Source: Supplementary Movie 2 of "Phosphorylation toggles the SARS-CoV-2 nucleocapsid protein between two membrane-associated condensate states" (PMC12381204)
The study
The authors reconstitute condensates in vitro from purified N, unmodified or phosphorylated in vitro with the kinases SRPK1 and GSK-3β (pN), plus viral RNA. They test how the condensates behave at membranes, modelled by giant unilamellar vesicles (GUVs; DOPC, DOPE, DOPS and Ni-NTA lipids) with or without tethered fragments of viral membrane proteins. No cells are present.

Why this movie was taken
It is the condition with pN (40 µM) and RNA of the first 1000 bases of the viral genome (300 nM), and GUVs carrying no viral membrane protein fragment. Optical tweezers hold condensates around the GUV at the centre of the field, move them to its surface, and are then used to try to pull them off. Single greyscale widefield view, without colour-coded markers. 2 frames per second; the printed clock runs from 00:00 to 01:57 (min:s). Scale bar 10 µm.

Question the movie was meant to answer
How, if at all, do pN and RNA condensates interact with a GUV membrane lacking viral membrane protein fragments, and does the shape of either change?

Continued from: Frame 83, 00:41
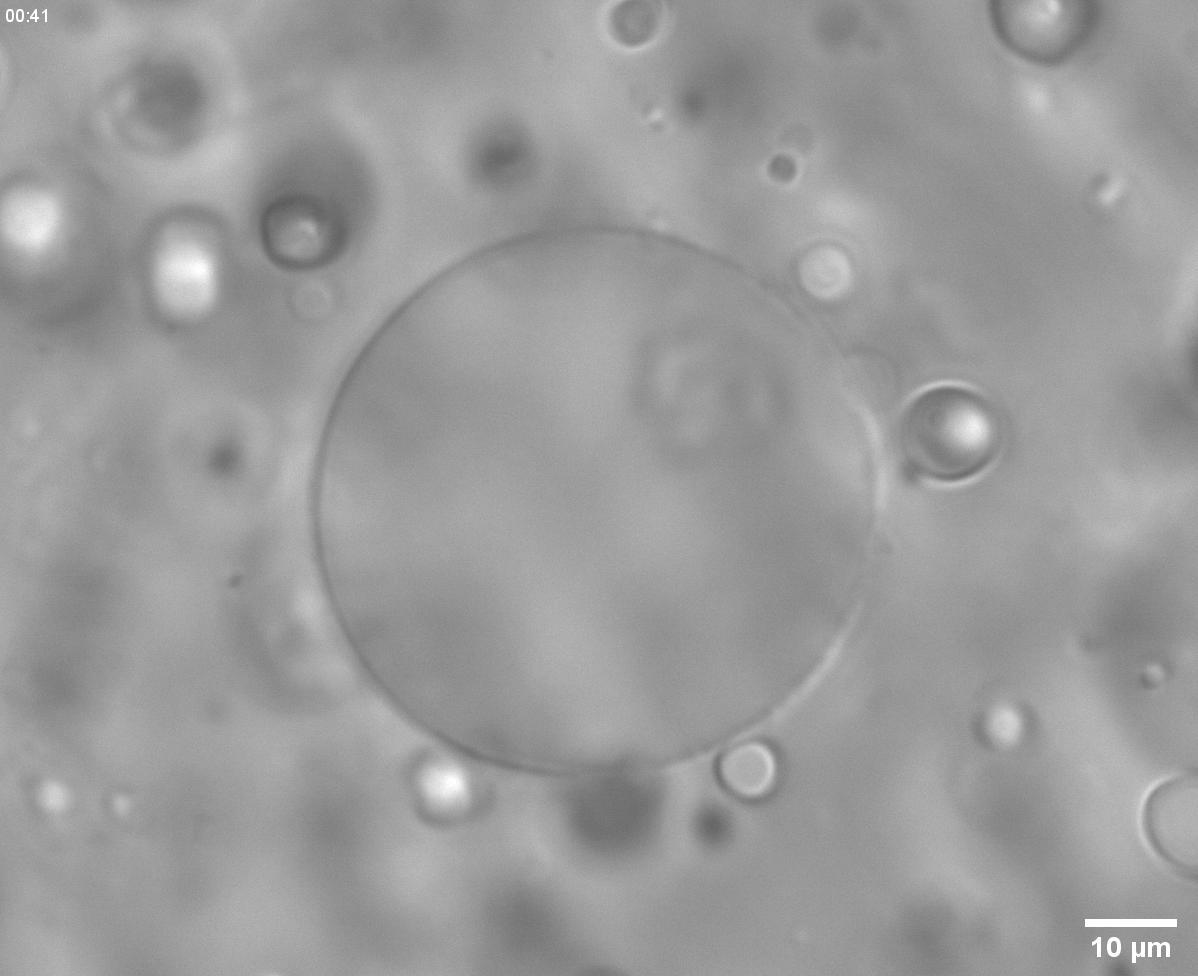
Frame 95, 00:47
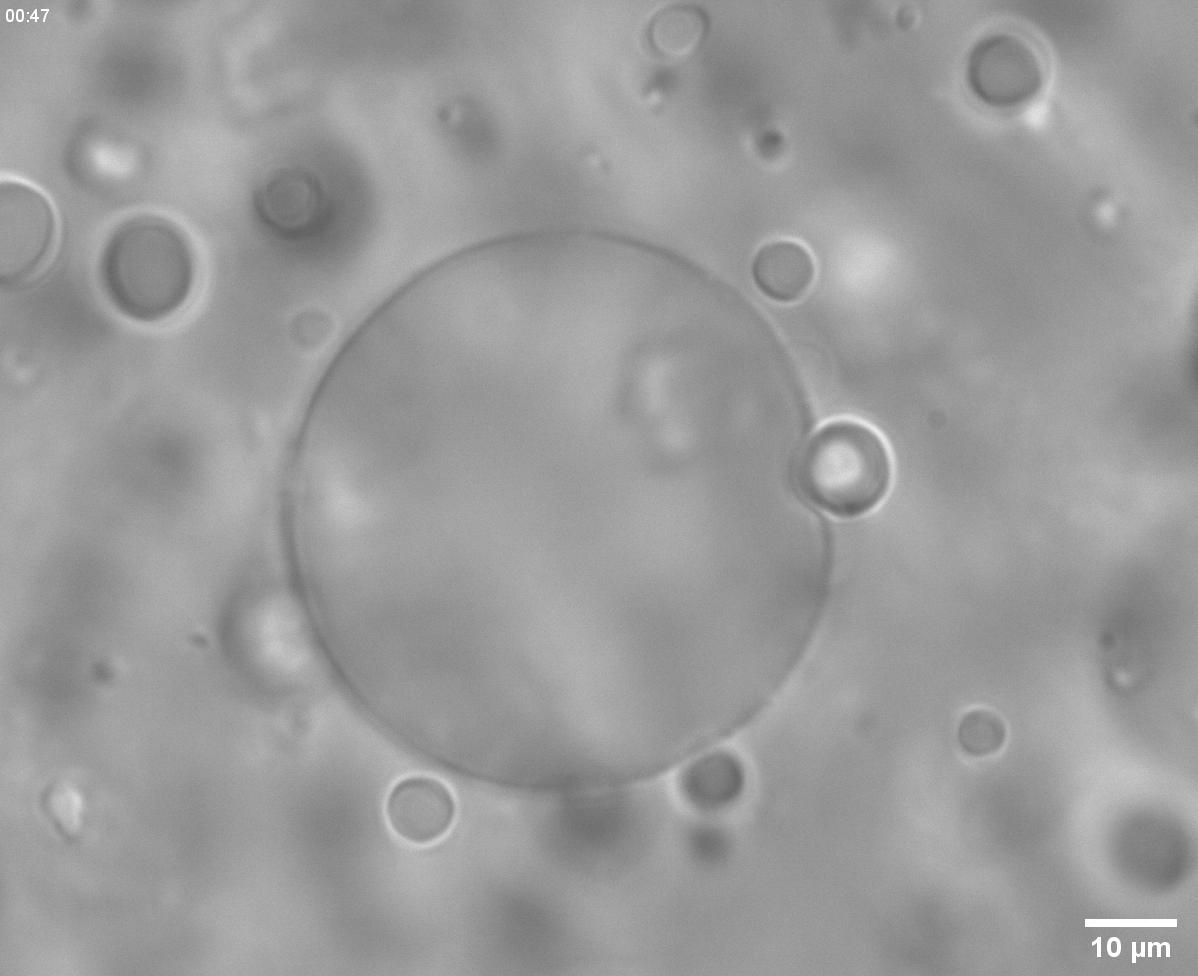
The bare bilayer releases the trapped pN/RNA condensate once more, then shows its clearest bend so far, under a push. The droplet, already about 10 µm off at the start of 00:42, is pressed to the rim through 00:43 and 00:44 and stands about 14 to 17 µm clear by 00:45, with no visible tether. By 00:47 it is pressed back, and the outline appears to curve inward around it, about 3 µm inside the vesicle's expected circle. The trap is probably denting a membrane with some area to spare. The droplet stays round and does not spread, so indentation fits better than wetting or engulfment, although overlap in projection may exaggerate its depth.

The GUV slides about 3 µm away from the push and becomes about 1 µm narrower along it, so it yields by moving, flattening slightly and denting together. Condensates at the upper left pass through focus without binding it. Whether the dent relaxes on withdrawal will distinguish trap-driven bending from adhesion.

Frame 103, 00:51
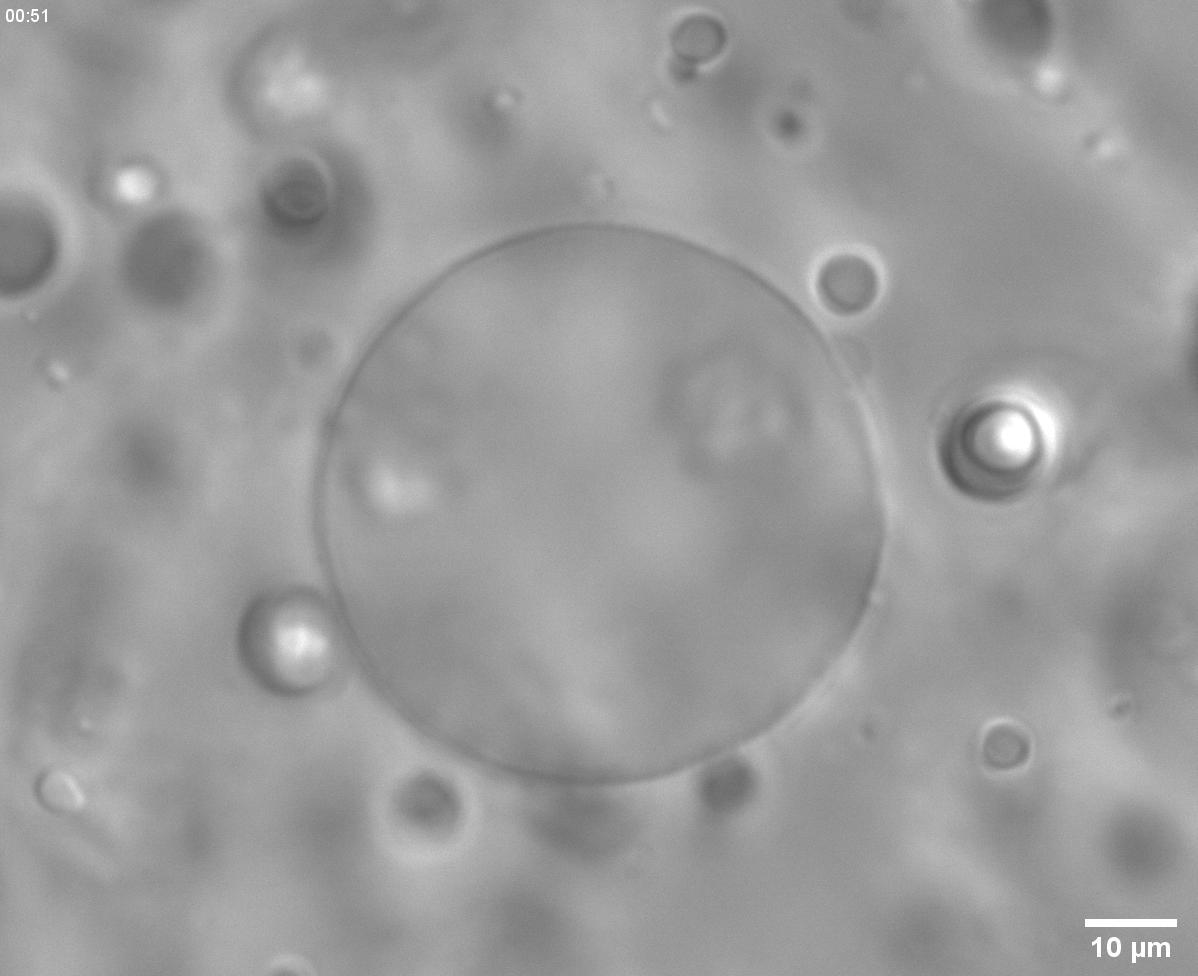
The bare bilayer recovers its curve when the trapped pN/RNA condensate withdraws, so the dent was trap-driven bending rather than wrapping sustained by adhesion. The droplet overlaps the rim further late at 00:47, retreats to its edge during 00:48 to 00:49, and by 00:50 is about 6 µm clear and round, with no tether or lasting dent.

The GUV follows by about 5 µm and regains its lost width. Just before release it looks slightly elongated along the pull, which may reflect weak, brief adhesion. Yet the small untrapped condensate at its upper right moves about 7 µm the same way, so flow clearly contributes.

The faint disc at the rim largely travels with the GUV. This coherent motion and its low contrast fit an attached small vesicle or membrane bud better than a condensate, which weakens the earlier defocused-droplet reading.

At the lower left, a larger untrapped condensate comes into focus against the rim, still round and not visibly bending it.

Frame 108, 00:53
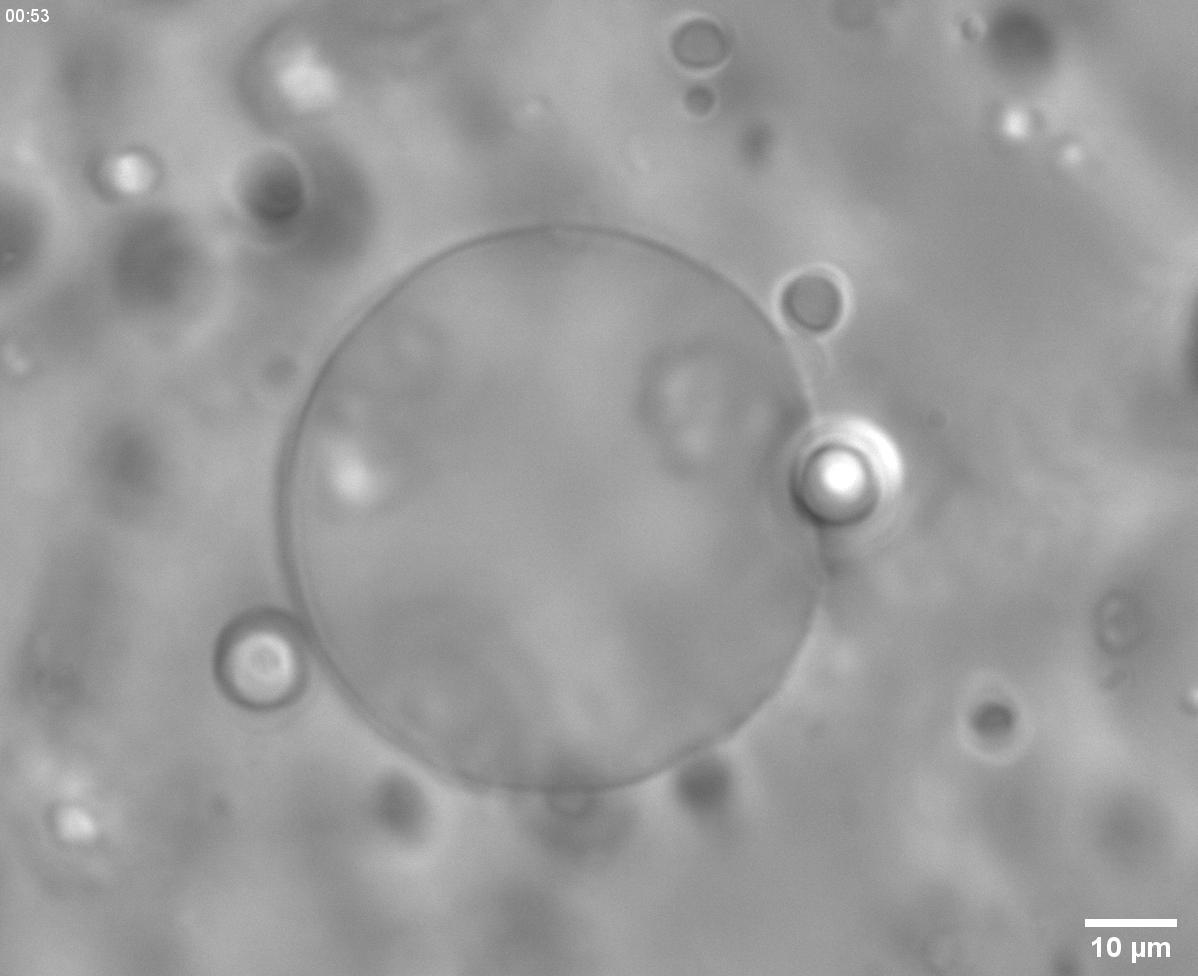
The pN/RNA condensate is pressed back against the bare bilayer, and the GUV again responds by sliding and flattening rather than by wrapping it. The droplet crosses its 6 µm gap mostly within 00:52, and at first the outline curves inward around it. By 00:53 the droplet has slowed while the vesicle keeps moving away, reaching about 4 to 5 µm in all and becoming roughly 2 to 3 µm narrower along the push. The membrane now runs into the droplet's sides, and the droplet remains round. This fits a load-driven dent, partly relieved as the vesicle slides, with no sign of the droplet spreading; overlap in projection still hides the contact line.

The untrapped condensates at the upper right and lower left shift about 3 to 4 µm in the same direction as the GUV and stay round at its rim. Flow or direct pushing can explain this without adhesion.

The faint disc also moves with the GUV and now shows a thin, low-contrast outline, which strengthens the small vesicle or bud reading.

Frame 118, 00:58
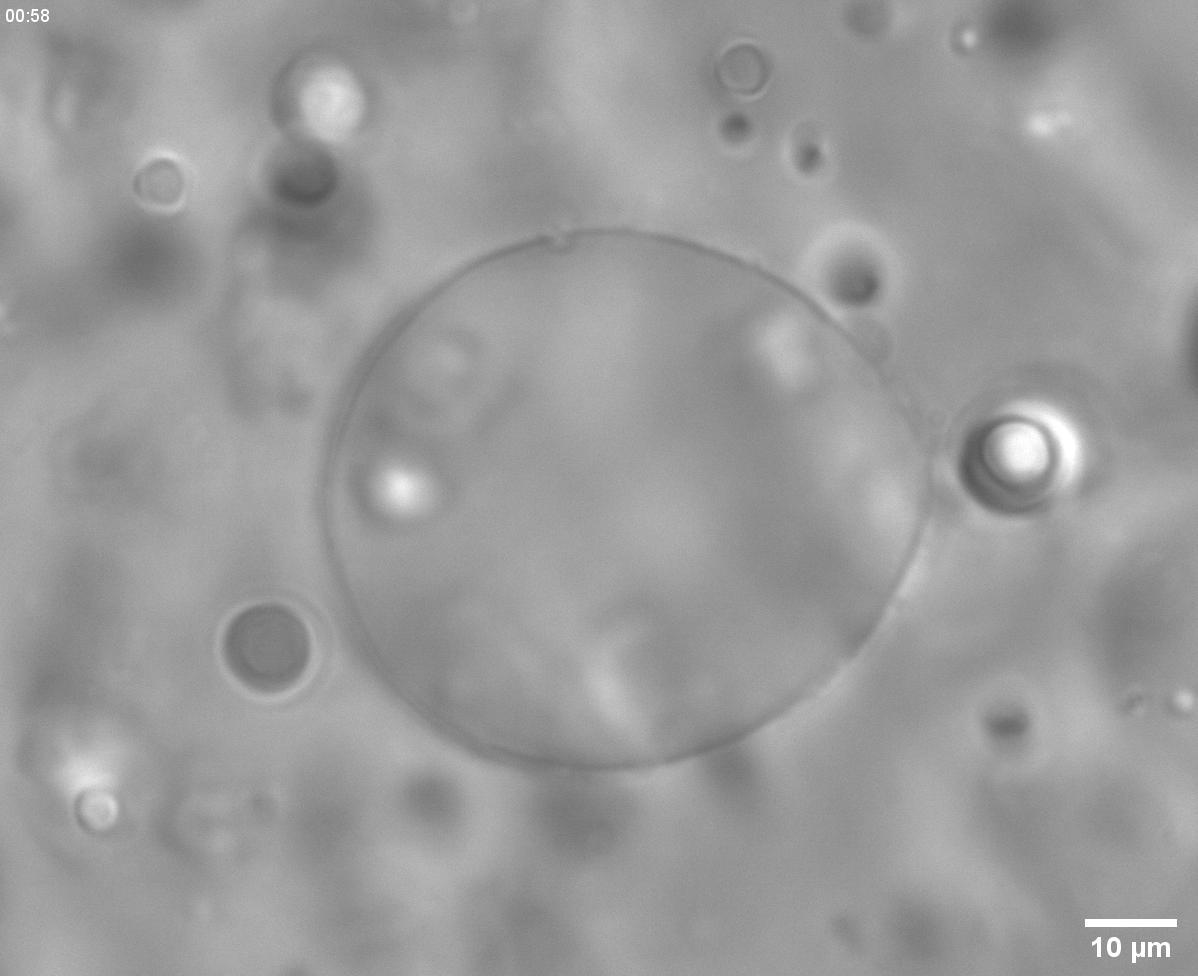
The bare bilayer still lets go of the pN/RNA condensate after its longest press so far, about 5 s, but this time the vesicle is visibly stretched as they part. From 00:53 to 00:57 the droplet sits against the rim and stays round, with no progressive spreading or engulfment. It then jumps about 20 µm outward by 00:58, clearing the membrane by roughly 3 to 4 µm. The GUV follows, its near pole by about 12 µm and its far side by only 6 to 7 µm, leaving it about 66 µm long and 59 µm wide. Such stretching needs some spare membrane area.

Weak adhesion that gave way late, or suction behind the fast-moving droplet, could cause it. Nearby untrapped condensates also shift the same way, so flow contributes, but brief adhesion now deserves more weight. No clear tether spans the gap. The lower-left condensate, meanwhile, had drifted off the rim during the hold and remains separate, arguing against stable binding.

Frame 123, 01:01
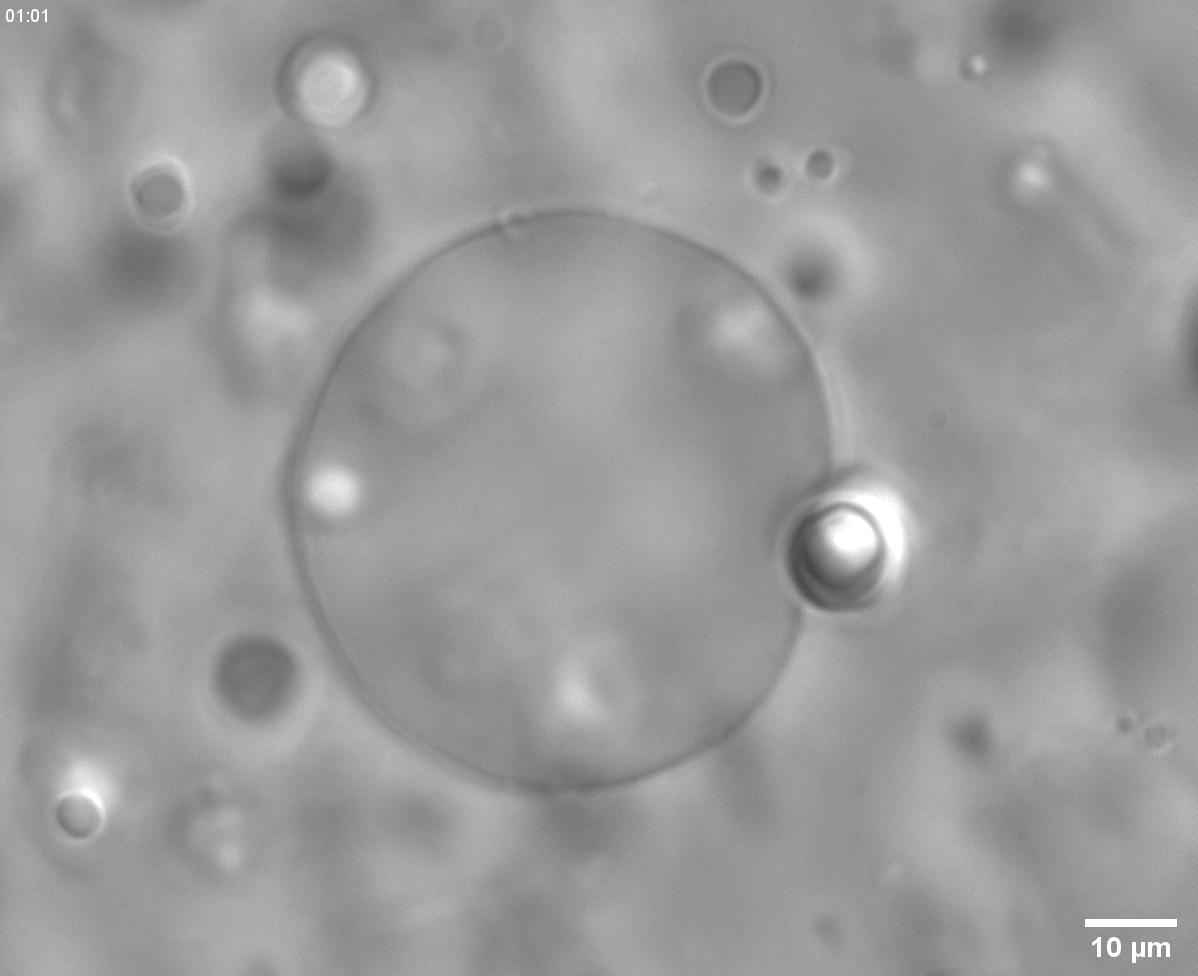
The stretched bilayer relaxes once the pN/RNA condensate is well away, so no adhesive bridge was sustaining its shape. As the trap draws the droplet from about 4 to 15–17 µm off the rim, the GUV rounds from roughly 66 by 59 µm at 00:58 to 62 by 61 µm by 01:00, probably as membrane tension and viscous drag come back into balance. The droplet stays compact, with no clear tether. A faint smear outside the near pole could be a defocused droplet or, less likely, residue.

The droplet then sweeps back. Still in 01:00, the membrane facing it flattens while a gap of about 2 µm seems to remain, suggesting that pressed fluid can deform the vesicle before contact. This weakens the adhesion reading of the 00:58 stretch and favours flow, without excluding brief sticking. By 01:01 the droplet overlaps the rim, still round, and the GUV is about 59 µm along the push and 63 µm across, its centre displaced about 5 µm since the sweep began.

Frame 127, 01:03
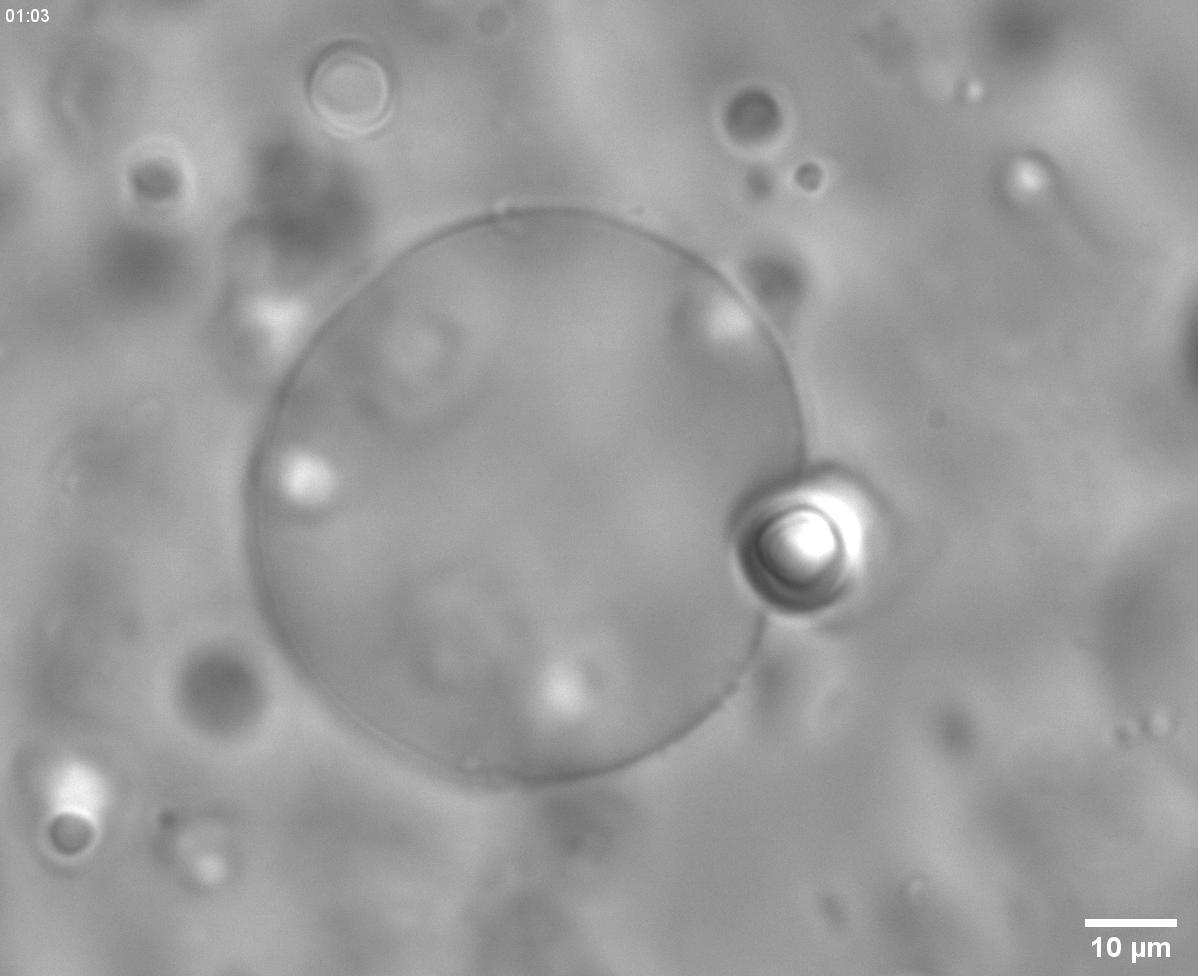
The bare bilayer is being held under the trapped pN/RNA condensate's push, and the GUV settles rather than wrapping the droplet. Droplet and vesicle travel together by about 4 µm, mostly within the first second. They then nearly stop, so push, membrane tension and drag no longer drive visible motion. The vesicle stays slightly flattened along the push, at about 60 by 63 µm, and its rim runs into the droplet's sides.

A dark crescent develops on the membrane-facing side, extending the overlap to perhaps 6 µm inside the expected circle. This may be a deeper dent or partial cupping by the membrane, but a droplet shifting in depth or a second one caught in the trap could look the same. The inner outline remains round and shows no clear spreading, so wetting is not established.

Untrapped condensates close to the vesicle shift about 3.5 µm with it, as carried fluid or direct pushing would produce without adhesion. Withdrawal will show whether this contact holds.

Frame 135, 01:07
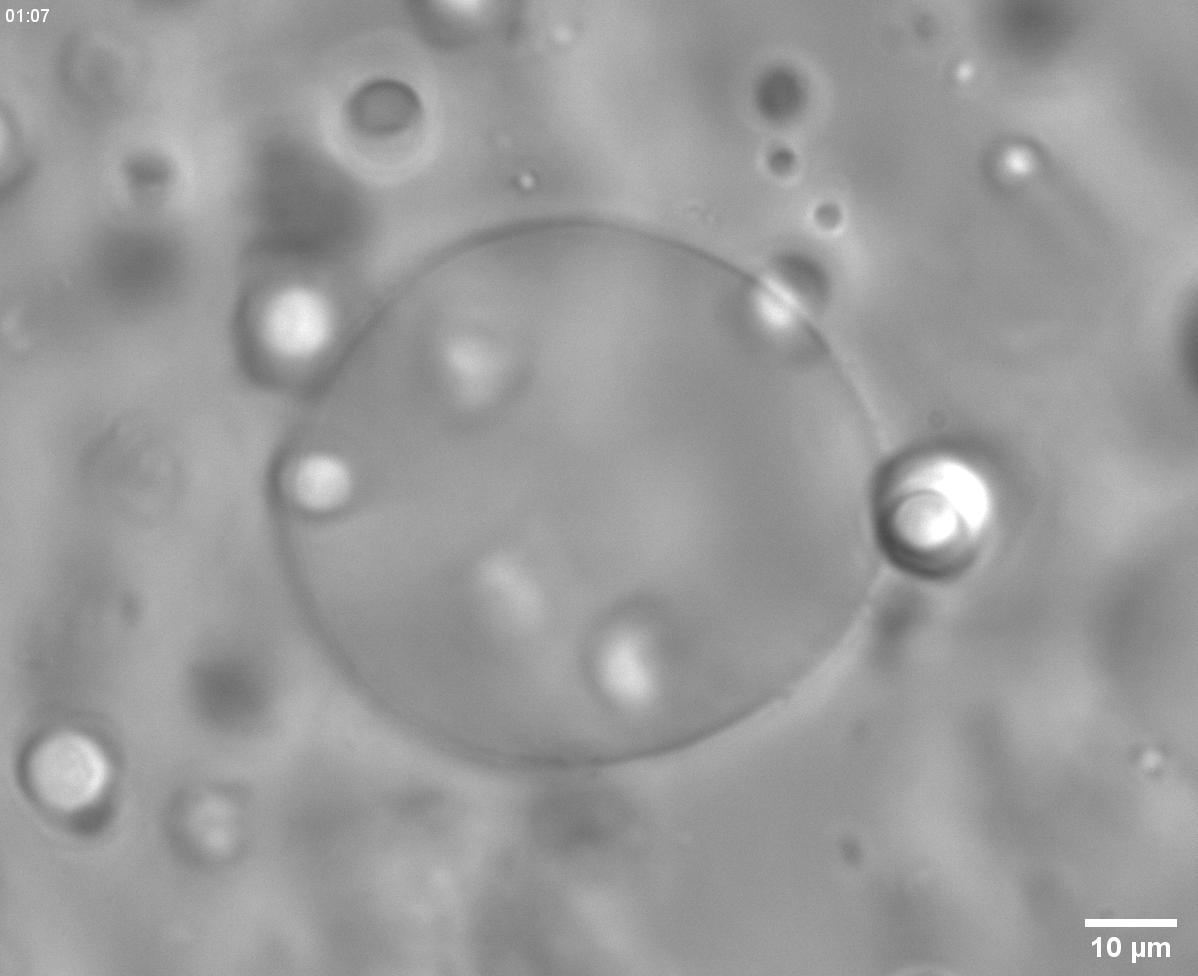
The bare bilayer is now drawn out behind the withdrawing pN/RNA condensate, the strongest hint of adhesion so far, though release is still untested. Until about 01:05 the droplet is held against the dented GUV with no further engulfment. Between 01:05 and 01:07 it moves outward by about 14 µm and still abuts the rim. The dent opens out, and the near side becomes tapered toward the contact, while the far side shifts only 2 to 3 µm. The vesicle lengthens from roughly 61 to 67 µm and narrows from 63 to 60 µm, so spare membrane area or flattening in depth must permit the stretch.

Weak adhesion would pull the contact this way, but fluid drawn in behind the droplet could too, and nearby untrapped condensates move outward by 3 to 7 µm. No narrow tether or spreading shows, and the pale, partly defocused rim hides the contact line. The dark crescent leaves with the droplet as the dent flattens, so it was probably not membrane cupping.

